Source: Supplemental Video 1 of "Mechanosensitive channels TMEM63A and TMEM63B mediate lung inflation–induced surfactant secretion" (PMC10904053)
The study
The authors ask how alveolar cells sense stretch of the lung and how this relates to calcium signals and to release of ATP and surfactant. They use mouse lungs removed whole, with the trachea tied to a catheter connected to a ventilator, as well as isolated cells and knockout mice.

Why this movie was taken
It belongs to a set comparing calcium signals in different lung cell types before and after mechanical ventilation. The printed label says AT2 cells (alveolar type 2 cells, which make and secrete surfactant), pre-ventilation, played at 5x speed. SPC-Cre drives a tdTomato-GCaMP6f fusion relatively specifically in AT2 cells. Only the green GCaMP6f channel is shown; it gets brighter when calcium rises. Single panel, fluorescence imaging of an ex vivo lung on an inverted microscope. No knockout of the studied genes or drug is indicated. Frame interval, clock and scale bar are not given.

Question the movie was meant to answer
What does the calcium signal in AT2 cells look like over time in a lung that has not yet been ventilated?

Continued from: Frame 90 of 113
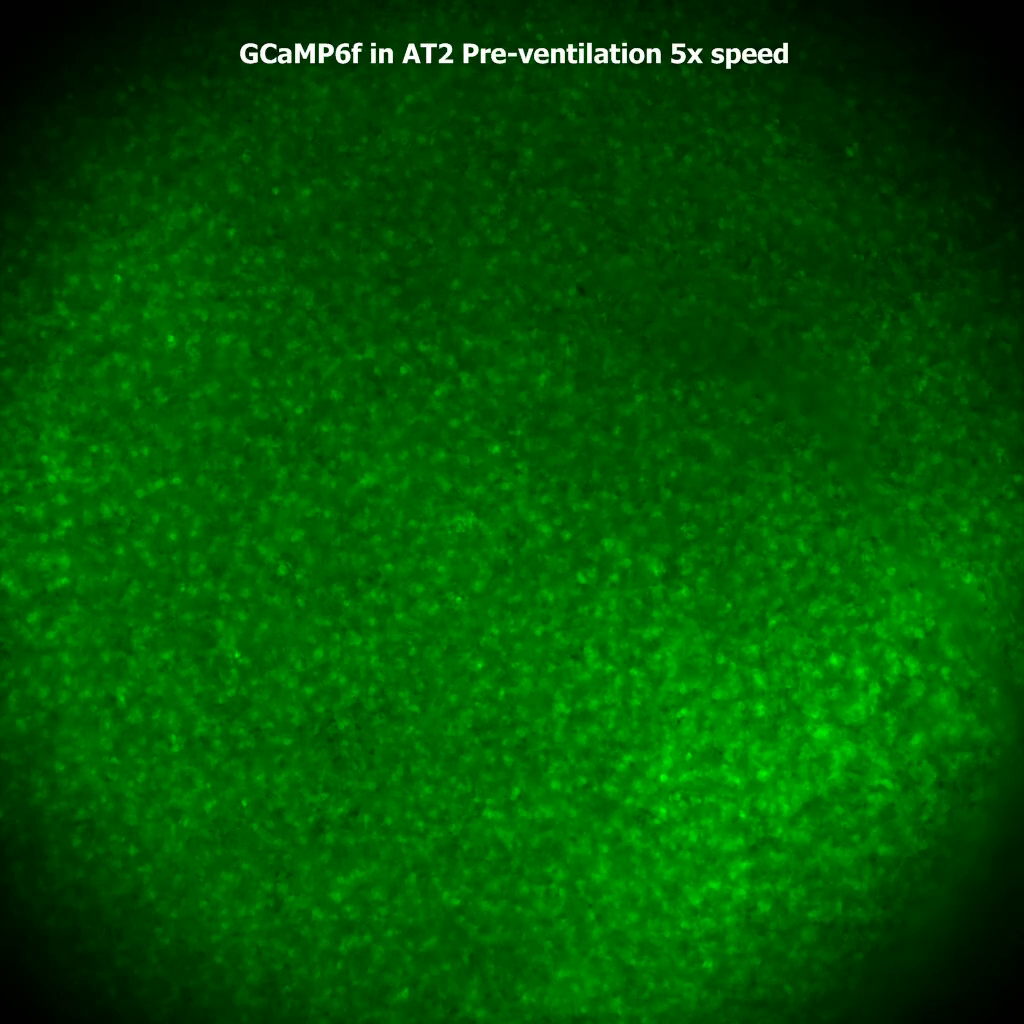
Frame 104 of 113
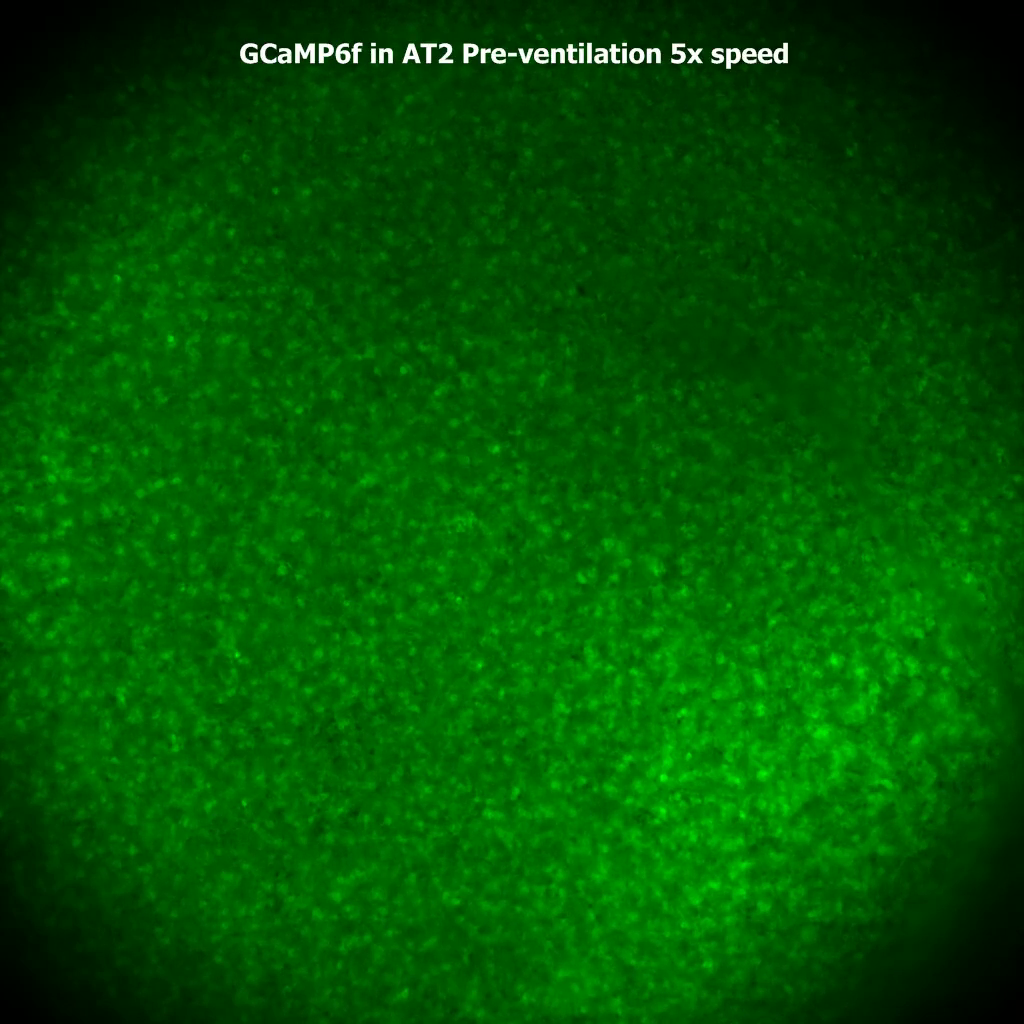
The second active type 2 cell continues its slow recovery: its GCaMP6f signal falls further but more gently, and by the end of the interval it is still somewhat above its starting level. Calcium clearance is probably nearing completion there, or a little entry persists. Meanwhile a small patch outside the brighter region, one cell or a few, brightens modestly early in the interval and stays up. Its signal is patchy and weak, so it is a less secure calcium rise than the other two. The remaining cells keep their pattern, with no wave or shared rise.

Near the end of the recording, the brighter region has kept its pattern almost throughout. This long stability makes differences in reporter amount, depth or illumination more likely than active signalling there, and comparison with the fused tdTomato, which does not respond to calcium, could help separate these. The unventilated baseline is therefore mostly quiet, with two convincing isolated transients and a few weaker ones in separate cells. The cells probably receive little shared stimulus, though whether stretch would supply one cannot be judged here.

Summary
Alveolar type 2 cells sit among thin type 1 cells and store surfactant in lamellar bodies. In earlier work, stretch and ATP raised their calcium, which promotes lamellar body fusion and surfactant release. In this unventilated lung most visible type 2 cells held a steady resting level: the GCaMP6f pattern kept its cell-by-cell differences from frame 1 to the end, with no wave or shared flash. Pumps were probably balancing a small calcium leak. Two spots, probably single cells, made clear transients. The first, faintly visible from the start, brightened abruptly at about frame 21, peaked around frames 28 to 32, had lost over half its rise by frame 41 and was near its starting level by about frame 50. The second, at the edge of the dimmer part, made a small rise around frames 45 to 50, jumped at frame 65, held until about frame 78, then fell slowly and remained slightly raised at the end. A few other spots changed more weakly, including one that rose and fell slowly over about frames 6 to 30 and one that brightened in the last five frames. Neighbours followed neither of the two large events. The field dimmed by only 1 to 2% over the whole movie, more easily explained by bleaching or lamp drift. No clock is given, so real durations are unknown.

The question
Before ventilation, type 2 cell calcium looks mostly flat over time, with two convincing single-cell transients (about frames 21 to 50 and 45 to 100), a handful of weaker, less certain ones, and no coordinated activity. Roughly ten of about 1,800 detectable spots changed clearly. Frames 1, 28, 70 and 104 together show both the steadiness and the exceptions. The movie answers the question clearly for large or shared calcium signals in this field, but only partly for small or brief ones, which tissue haze, video compression and GCaMP6f's weak response near resting calcium could hide. It is one lung without a frame interval or calibration, so event rates in real time and absolute calcium cannot be given. On its own it cannot show what ventilation does, or whether ATP or surfactant is released. In the paper's companion post-ventilation movie of type 2 cells, several hundred spots brighten or fade strongly, many with the same steep rise and slow fall, so this baseline is quiet by comparison and its rare events look like the same kind of signal.

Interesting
First, two distant cells each rose abruptly after a smaller step, stayed high for several frames and then faded in place. This could be spontaneous release of stored calcium that became regenerative, perhaps prolonged by calcium entry. I am fairly sure these are calcium transients, but unsure of the source. Simultaneous tdTomato imaging would exclude focus shifts and specks; IP3 receptor block or calcium-free solution would test the source.

Second, neighbours did not respond. Resting type 2 cells may be poorly coupled, or one cell's signal may be too weak to recruit others. I am fairly sure no large response occurred, but unsure why. Uncaging IP3 or calcium in one cell, with and without gap-junction block or apyrase, while imaging type 1 cells as well, would test this.

Third, brightness differed stably between cells and regions. Reporter amount, depth or illumination is the likelier cause, but different resting calcium levels are possible; confidence is low. The GCaMP6f-to-tdTomato ratio, calibrated with ionophore, would separate these.

